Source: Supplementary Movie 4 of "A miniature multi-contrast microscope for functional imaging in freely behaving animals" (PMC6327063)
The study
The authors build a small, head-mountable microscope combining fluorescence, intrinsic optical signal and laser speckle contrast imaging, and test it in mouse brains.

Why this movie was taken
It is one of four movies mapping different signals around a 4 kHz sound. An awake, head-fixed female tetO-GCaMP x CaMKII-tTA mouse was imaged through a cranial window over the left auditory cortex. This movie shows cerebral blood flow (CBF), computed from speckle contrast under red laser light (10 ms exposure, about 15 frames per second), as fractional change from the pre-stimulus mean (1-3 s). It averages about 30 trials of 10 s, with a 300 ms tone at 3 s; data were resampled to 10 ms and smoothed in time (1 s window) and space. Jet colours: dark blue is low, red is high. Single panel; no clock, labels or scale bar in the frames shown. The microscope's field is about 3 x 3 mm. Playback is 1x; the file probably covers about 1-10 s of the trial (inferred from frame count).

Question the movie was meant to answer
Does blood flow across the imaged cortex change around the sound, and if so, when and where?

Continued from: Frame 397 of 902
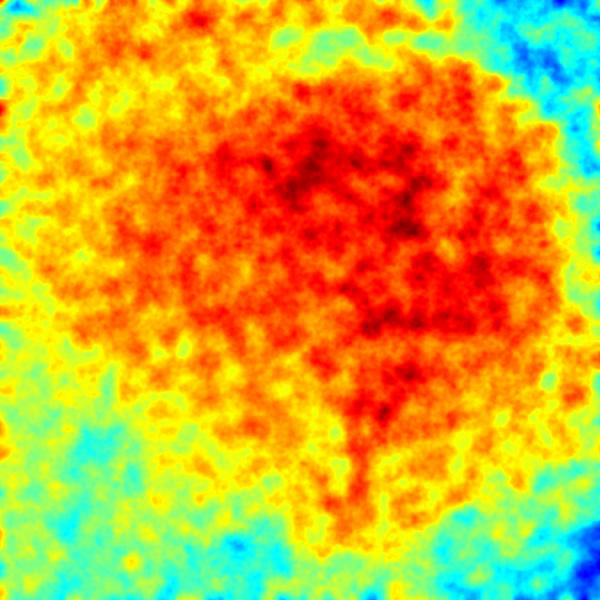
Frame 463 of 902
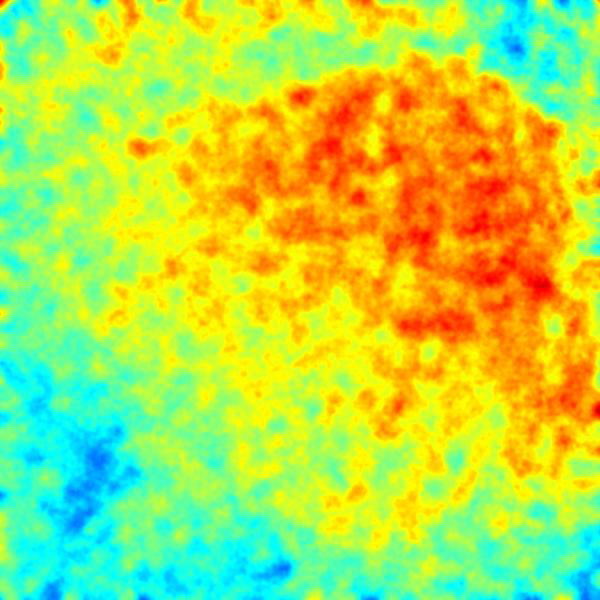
The cortical vessels are giving up most of their extra flow, smoothly and without lasting rebound, by about 2.6 s after tone onset on the inferred timing. A fall sustained over 0.66 s, several original camera periods, fits arteriolar muscle regaining tone as dilating signals wane, and confirms a central flow peak near 1.4 s in this averaged map.

The recovery is uneven. Flow drops most in the left and lower central cortex, while the right side of the territory holds better and the lower-right margin gains. The held flow sits over the strongest calcium focus of the companion movie, so dilation probably outlasts where neurons were driven hardest. Blood draining or redistributing that way, or a slow drift in illumination or brain position, could also tilt the map. The lower-left low zone deepens to below its 1-3 s mean, possibly an early undershoot, though flow there was also below that mean before the tone.

The streak toward the lower margin breaks up and fades, so the vessel's extra flow was transient. Both corner deficits now ease as the center falls, which suits a shared movement or edge artefact.

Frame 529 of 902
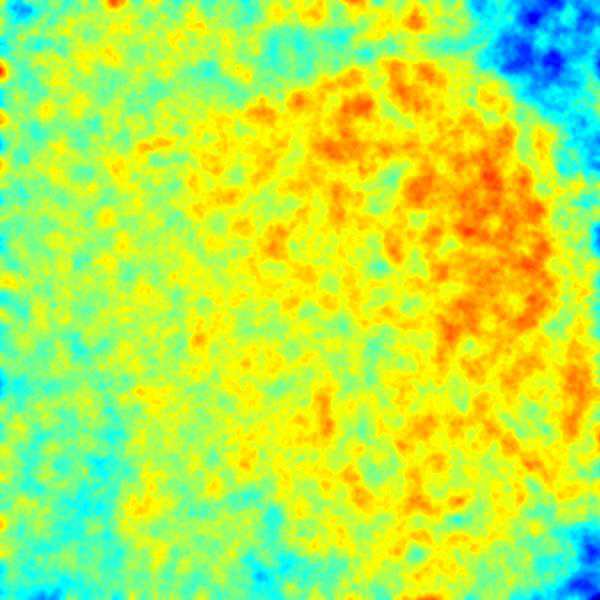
The cortical vessels are returning toward a more even flow about 3.3 s after tone onset by the inferred timing, with the last clear elevation confined to the right side of the responding territory, over the strongest calcium focus of the companion movie. The return is interrupted: at about 2.9 to 3.1 s flow rises slightly over most of the field, most in the lower cortex, then falls again. No new tone drives this, so a vasomotor, arousal or movement fluctuation is likelier than renewed local dilation. The center resumes fading at once, while the right-hand cortex holds longer and weakens mostly near the end. Arterioles there may be slower to regain tone, or may have dilated more.

The lower-left low zone fills in largely during that same broad rise. Recovery from a brief undershoot could contribute, but the shared rise explains much of it without blood being diverted from one region to another. Patches toward the lower margin gain too and change too quickly to call vessels.

Both corner deficits deepen again, the upper one strongly, so a single tone-evoked movement no longer explains them. Renewed movement or edge artefact is likelier than local ischemia, since they lie beyond the window rim.

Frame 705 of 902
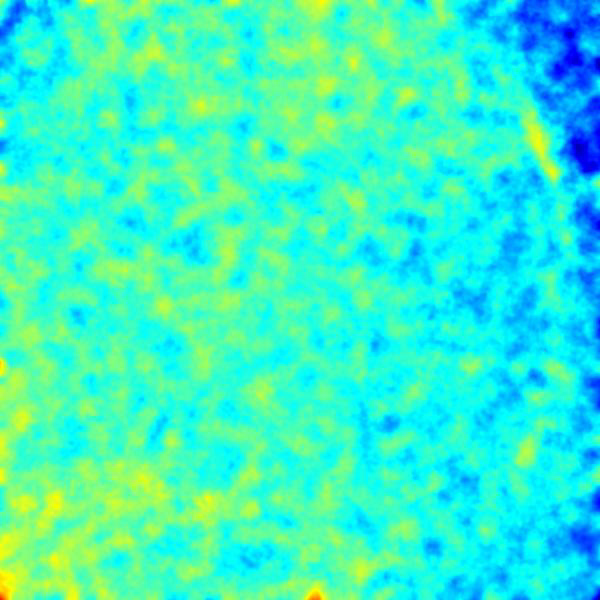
The cortical vessels have lost the rest of their extra flow by about 5 s after tone onset on the inferred timing, and perfusion is now below its 1-3 s mean across the field. The right-hand cortex, which stayed elevated longest, falls furthest and is now among the least perfused tissue away from the corners. Arterioles there may have regained tone and overshot, giving a post-stimulus undershoot. However, the field was almost as low in the first half second of the file, before any tone, so falling arousal or slow vasomotion could lower flow this much without an overshoot.

The lower-left cortex becomes the best perfused mainly because the rest falls: it rises for about a second, slips back, and ends near where it began. This reversed gradient therefore gives little sign of blood moving there from the constricting territory, and drifting illumination or brain position would tilt the map similarly.

Low flow now extends from the upper corner along the right margin, beside a narrow raised streak. The same streak was present before the tone, along the window rim, so it is a fixed structure at the edge and not a vessel newly recruited by the sound.

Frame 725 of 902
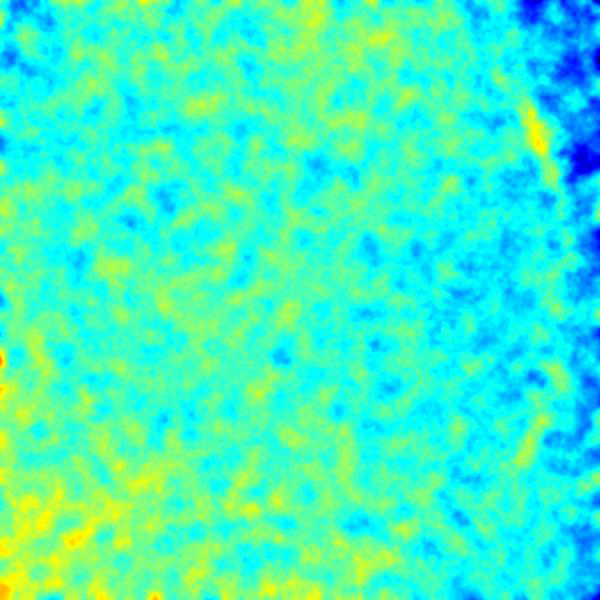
The cortical vessels stay in their low, tilted state at about 5.25 s after tone onset by the inferred timing: flow is lowest on the right, where the response lasted longest, and highest toward the lower-left. Over this 0.2 s, about three original camera periods, the right-hand cortex neither recovers clearly nor falls further. A slow undershoot, with arterioles holding extra tone, would look this steady, but so would drifting illumination or brain position.

The lower-left and lower-middle cortex gain slightly without a matching loss on the right, which gives no new support to blood redistributing between them.

The narrow streak beside the right margin keeps its place while its upper part strengthens and its lower end weakens, and a shorter streak farther down that margin lengthens. Both lie along the window rim, and the upper one was there before the tone, so they are more likely fixed features of the edge than vessels answering the sound. The adjacent upper corner deficit eases slightly and patchily.

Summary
Pial arteries, penetrating arterioles and capillaries supply the auditory cortex. Speckle contrast reports how fast red cells move through them, relative to the 1-3 s mean. In other sensory cortex, active neurons release signals that relax arteriolar muscle, so flow rises after a short lag.

Flow was not steady before the sound: it climbed across the whole field early in the file, by about a quarter of the display range, and was level and slightly above its mean at tone onset (3 s, frame 199). Perfusion then climbed further across a broad central territory, clearly by 0.65 s after onset (frame 265). The lower-left turned down first, near 1 s, the center peaked near 1.4 s (frame 341) and the right near 1.5 s (frame 349). Flow fell clearly by 1.8 s (frame 381), and last on the right, still elevated at 2.6-3.3 s. By about 5 s the field was below its mean, with the right lowest (frames 705, 725). It then rose everywhere, so that by frame 861 mean flow nearly matched its level at the evoked peak, without a new tone. Abrupt steps recurred near the camera rate and are not arteriolar.

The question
The movie answers this partly. Averaged flow rises after the sound over the center and right of the field, peaks near 1.4-1.5 s and declines over the following seconds (frames 265, 341, 349, 381, 463, 529). Timing alone does not tie flow to the tone, because field-wide swings before the tone and at the end are as large or larger. The place does: the rise stops near the same window rim as the companion calcium response, and flow lasts longest over the strongest calcium focus. Central flow peaks about 0.2 s after calcium and about 0.5 s before blood volume, as neurovascular coupling predicts.

The baseline confirms that the file starts at 1 s. Calcium does not precede the tone, so the smoothing seems to average the preceding second; true times may be up to 0.5 s earlier than those given. Colour gives the sign relative to the 1-3 s mean but no percentage. Without silent or other-frequency trials, a 4 kHz response cannot be separated from arousal or movement, or the tone's territory mapped.

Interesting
First, flow outlasted on the right, over the strongest calcium focus, and that cortex later became among the least perfused. Stronger local drive would explain the first part; I am fairly sure of the place. An overshooting constriction is uncertain, since flow was almost as low before the tone. Silent trials, motion tracking and two-photon arteriole diameters would test it.

Second, a streak toward the lower margin lies over a branch seen in the blood-volume and calcium movies. It stood out most near 2 s, about when blood volume peaked, then faded by 2.6 s. It is probably a pial vessel; whether artery or vein needs an angiogram. The upper low band, the corners and the streaks near the right border lie at or beyond the window rim, and are probably edge effects.

Third, the broad swings before the tone and at the end survive averaging of about 30 trials. The calcium and blood-volume movies show no rise of comparable share before the tone, and blood volume falls during the last one. Movement that blurs speckle, or different trials in each channel, could explain this; so could arousal or vasomotion. Confidence is low. Body-motion and pupil records with simultaneous channels would decide.

